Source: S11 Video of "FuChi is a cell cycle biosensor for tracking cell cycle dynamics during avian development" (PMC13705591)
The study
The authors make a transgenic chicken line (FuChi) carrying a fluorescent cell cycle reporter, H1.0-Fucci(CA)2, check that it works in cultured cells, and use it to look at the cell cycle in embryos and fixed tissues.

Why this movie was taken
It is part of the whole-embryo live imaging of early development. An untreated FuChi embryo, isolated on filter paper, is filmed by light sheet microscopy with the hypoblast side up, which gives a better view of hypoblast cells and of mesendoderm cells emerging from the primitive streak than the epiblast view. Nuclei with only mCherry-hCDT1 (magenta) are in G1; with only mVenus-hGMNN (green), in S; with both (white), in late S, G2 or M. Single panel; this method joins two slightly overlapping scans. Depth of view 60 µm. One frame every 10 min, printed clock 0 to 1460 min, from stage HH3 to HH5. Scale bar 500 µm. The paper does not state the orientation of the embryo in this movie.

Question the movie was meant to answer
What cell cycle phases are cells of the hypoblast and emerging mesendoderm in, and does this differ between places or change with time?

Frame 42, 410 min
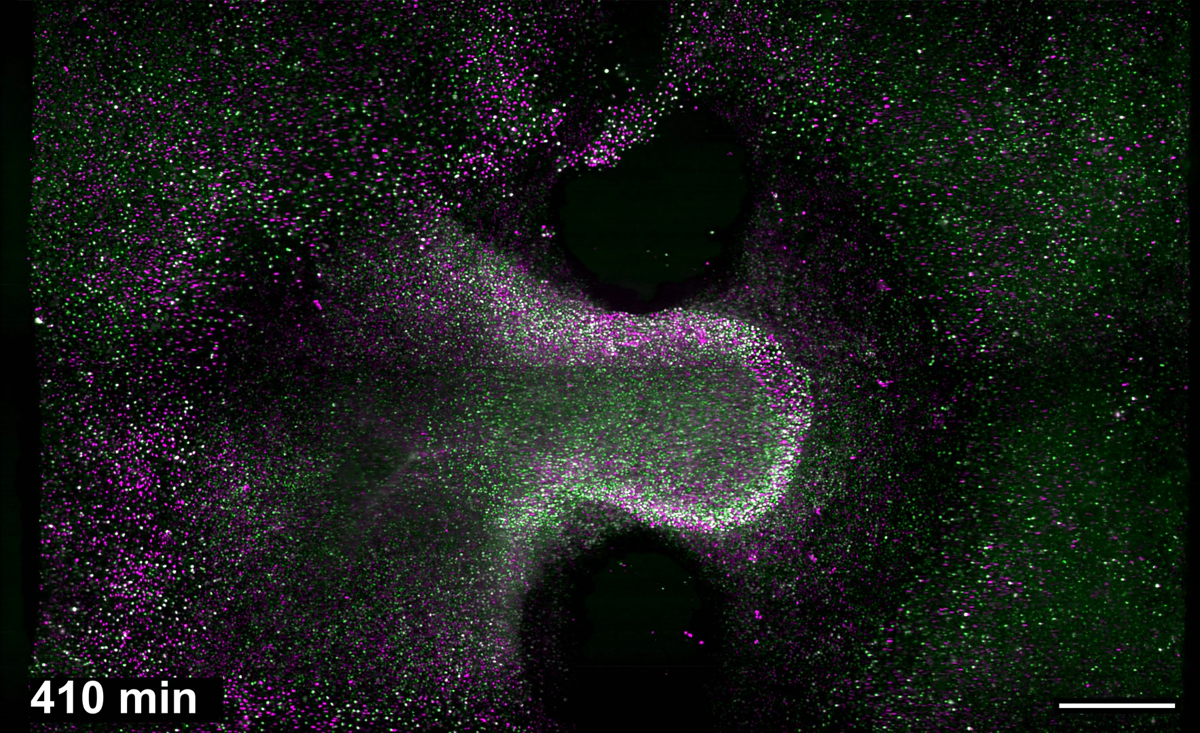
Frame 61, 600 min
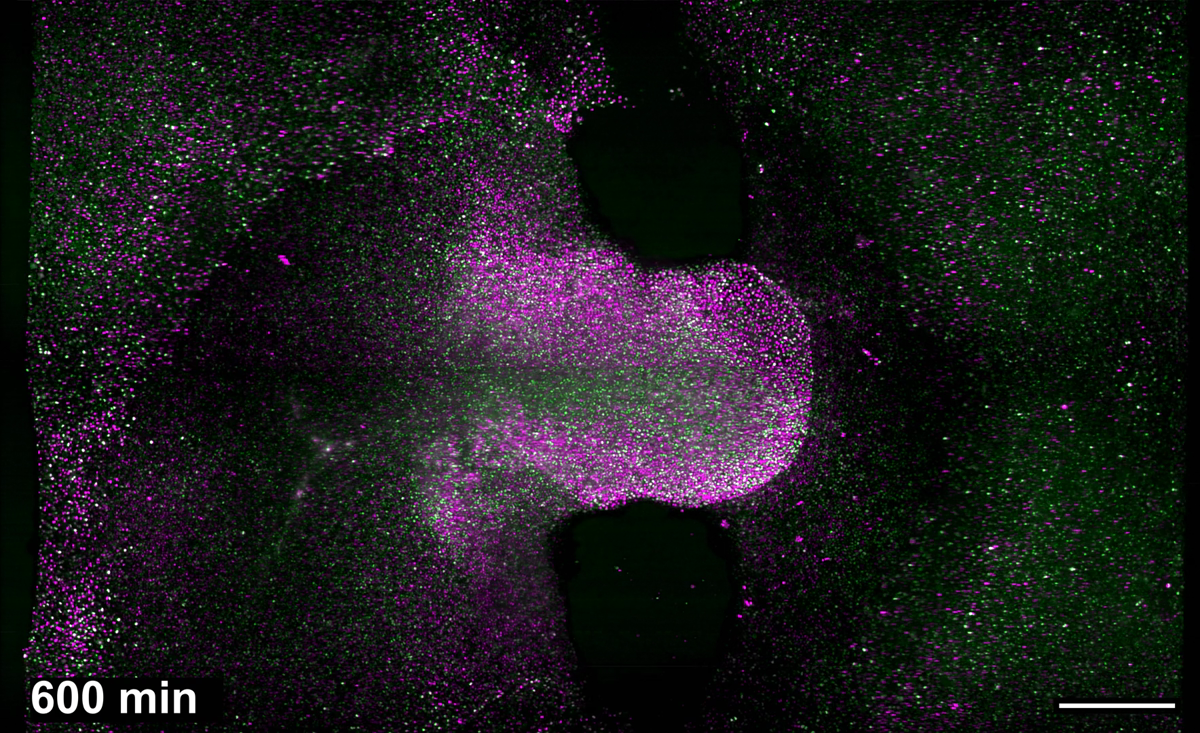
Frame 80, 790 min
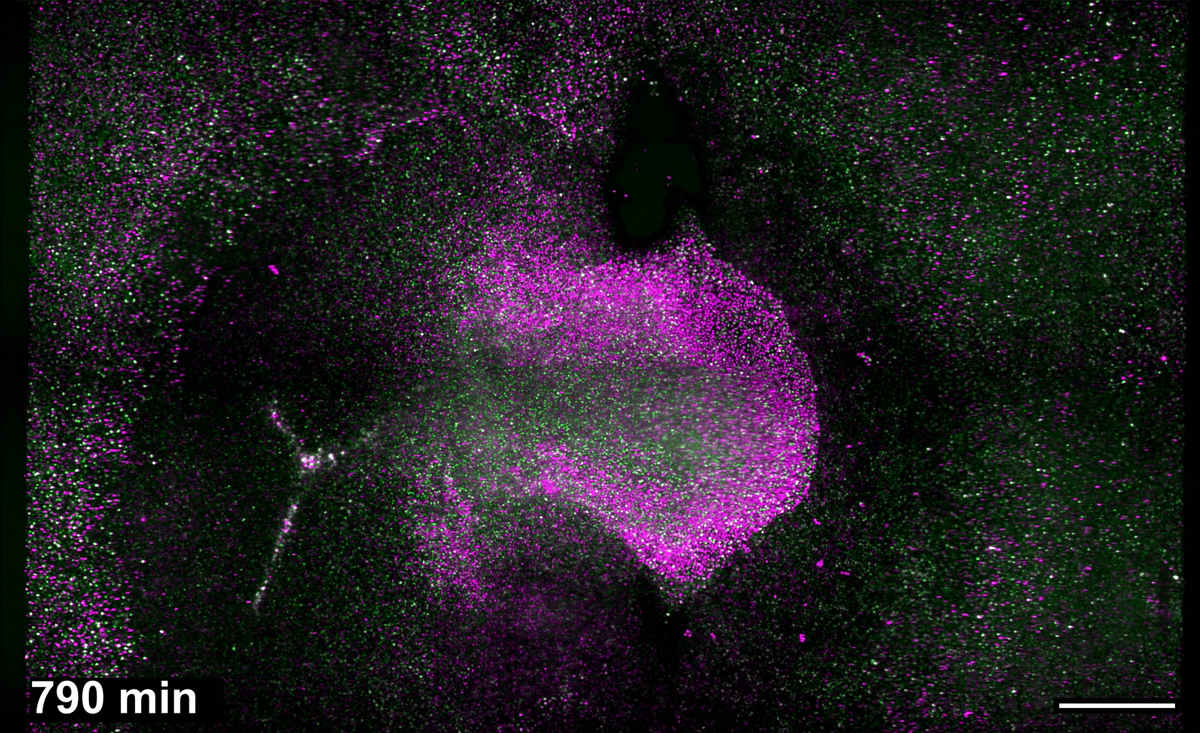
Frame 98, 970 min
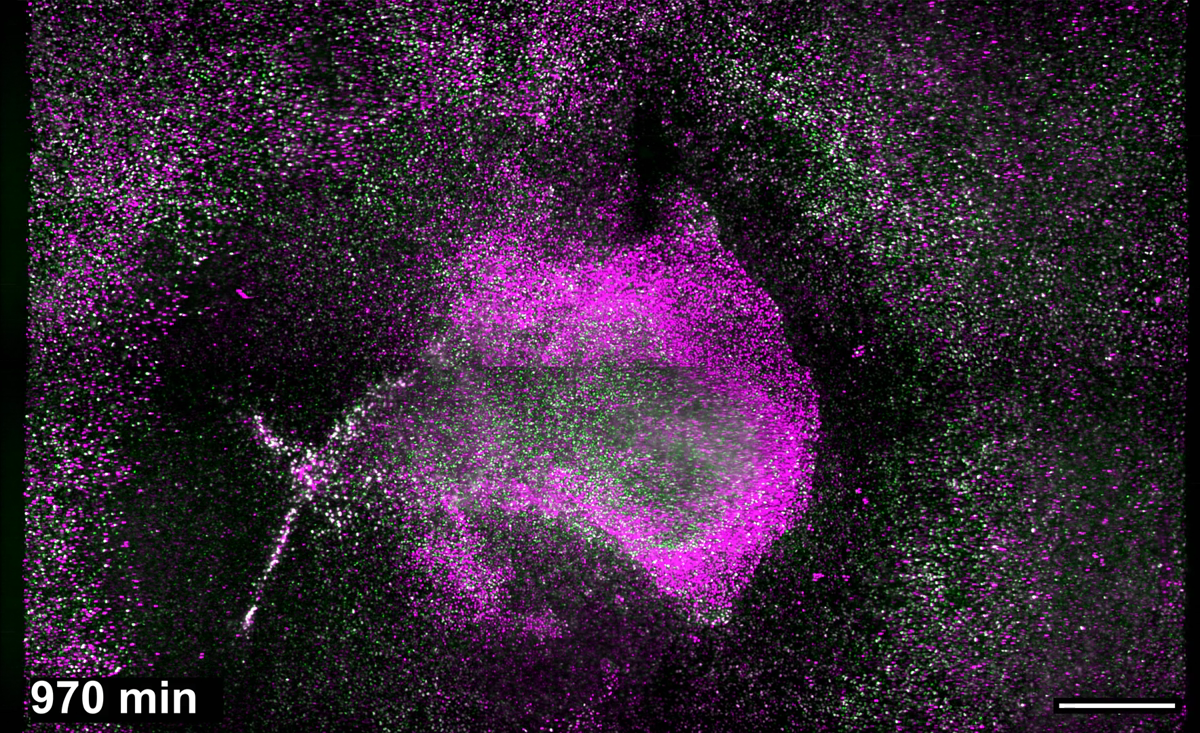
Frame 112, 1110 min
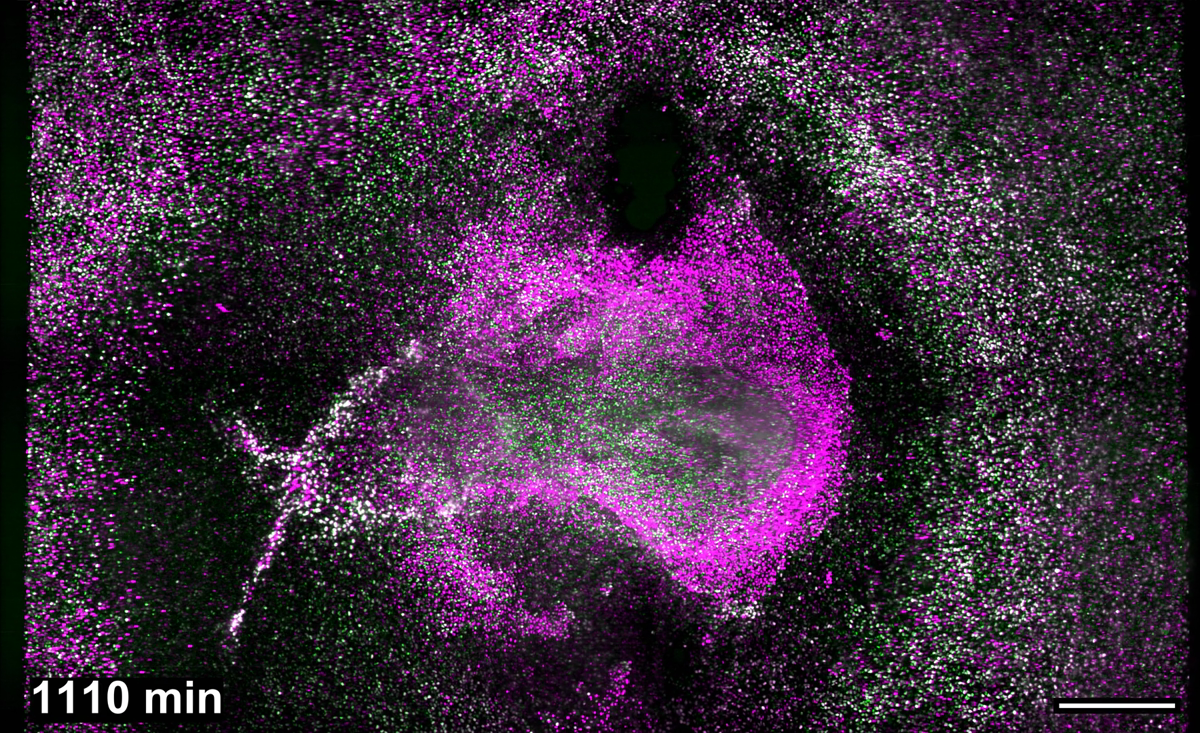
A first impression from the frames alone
A branching multi-armed line of double-positive cells forms, persists and grows to bracket the domain's rear. Seen: a faint branching ridge by about frame 34 is carried rearward and becomes a three-armed line by frame 61. It brightens, gains an arm toward one flank of the domain by about frame 96 and another toward the opposite flank by about frame 109, and the arms then straighten. Many of its cells are double-positive, with mCherry-only cells near the junction. Inference: it could be a suture where retracting or spreading ventral sheets (endoblast, hypoblast, endoderm) meet, with junction cells held in G2. It could also be a tension-aligned fold that stacks nuclei, or cells gathering along a matrix track. Its long life and branching are not explained by the background.

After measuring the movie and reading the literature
Branching line of cells behind the primitive streak
In one cultured chick embryo, a Y-shaped line of bright cells, most carrying both cell cycle labels, appears at the rear of the primitive streak and later gains two forward arms; whether it is the forked end of the streak, a fold or a seam cannot be told from this movie.

What cannot be tested comes first: the movie is a projection, Fig 7E is not available, and no second hypoblast-side embryo is supplied. The tissue, layer and cause of the line therefore stay open.

The observation itself holds, in one embryo. A faint ridge at the rear of the streak-derived domain is present by frames 20-28 and branches by 32-36. It becomes a sharp three-armed line by frames 58-76, with forward arms clear by about 96 and 112, and lasts to the end. It drifts rearward roughly with tissue, although back-tracking misses the early ridge by about 40 px. It is not a stitch line or repeated frame.

Its growth is overstated by brightness: early contrast comes partly from darkening flanks, and late brightening follows the whole frame. The lower forward arm condenses from a scattered cloud, and in green the arms outline a teardrop.

The double label is real but not unique. Among bright red nuclei, 97 of 108 on the arms and 205 of 437 around them carry green at frame 112; displacing green along the arm gives much lower values in 15 of 15 arm-frames. Yet area opaca nuclei are similar (0.77 against 0.82-0.89), and the junction is lowest (0.57). By frame 147 the arms are at 105 of 161, and one arm, 19 of 45, is no different from its surroundings. That argues against cells held in G2, though no cell was tracked and saturation may bias late ratios.

My best guess, at about 45%, is the forked rear end of the streak and then its rims. It lies on the rear axis, and S4 has a tapering V with bright foci there, but S4 does not branch, and the arms are long. A fold is close behind at about 35%. Flanks did not close on the line while it sharpened at frames 58-64, where PIV quality is modest, but they closed on 4 of 4 arms at frames 124-130. This late closing counts against my reading and also suits a seam between ventral sheets, about 15%.

The passages read, S6 Fig and four response files do not mention the line. The nearest opened paper describes the streak shrinking from its rear end, without a branching line in the passages read. Sections through an arm, or the authors' two unshown repeats, would settle it.

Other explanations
1. Fold or pleat, about 35%. For: straight multi-armed lines, filter-paper culture, large holes by frame 30, and flanks closing on 4 of 4 arms at frames 124-130 (0.17-0.39 px/frame near, 0.37-0.75 further out); negative divergence at the junction late. Against: during sharpening (frames 58-64) flanks open on both arms measured (-0.73 to -1.28 px/frame; correlations only 0.37-0.49); at frames 70-76 UL closes slightly and LL opens; at 92-98 3 of 3 arms are still or open. Coarse PIV divergence is positive in frames 46-86. Green rarely survives displacement along the arm, so stacking alone does not explain double-positives. So closing may tighten the line late but did not visibly make it.
2. Suture between ventral sheets, about 15%. For: UR at frame 96 looks like a sheet edge (red 64 inside, 16 outside, 86 on it), the late closing, and opaca-like colour. Against: no two sheets meet on the early line.
3. Cells held in G2 at the junction: not supported. The junction is least double-positive, enrichment declines with time, no cell was tracked.
4. Stitch, repeat-frame or display artefact, under 5%: it branches and moves, and minimum frame difference is 14.7. Display or global brightening does exaggerate late growth.

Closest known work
Nearest opened: PMC8260230 (passages), chick streak regression. Same: rear of the chick streak at about HH5, ventral imaging, and shrinkage of the streak from its rear end. Different: the passages read report no branching line and no cell cycle label. What is left as new is only the descriptive line, in one embryo, and its double label.
PMC11087055 (opened): streak shape under mitotic arrest; no forked rear end in the passages returned.
PMC13228638 (abstract only available): endoderm under Hensen's node; other place.
PMC12578438 (search abstract only): mesoderm meshwork; not a single lasting line.
PMC2000891 (search abstract only): rostral and caudal endoderm markers.
Eight searches of titles and abstracts found no such line; that is weak evidence of absence.

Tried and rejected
- Double-positive by crowding alone: rejected in 15 of 15 arm-frames by displacement along the arm; the earlier sideways shift was a weaker control.
- Line made by convergence: not seen while it sharpened (frames 58-64); closing on 4 of 4 arms at 124-130; mixed at 108-114 and 140-146.
- Brightening as growth: late part follows the whole frame.
- Discarded: a matched test with 0-6 nuclei per arm and a run that ran out of memory.
- Not done: single-cell tracking, depth analysis.

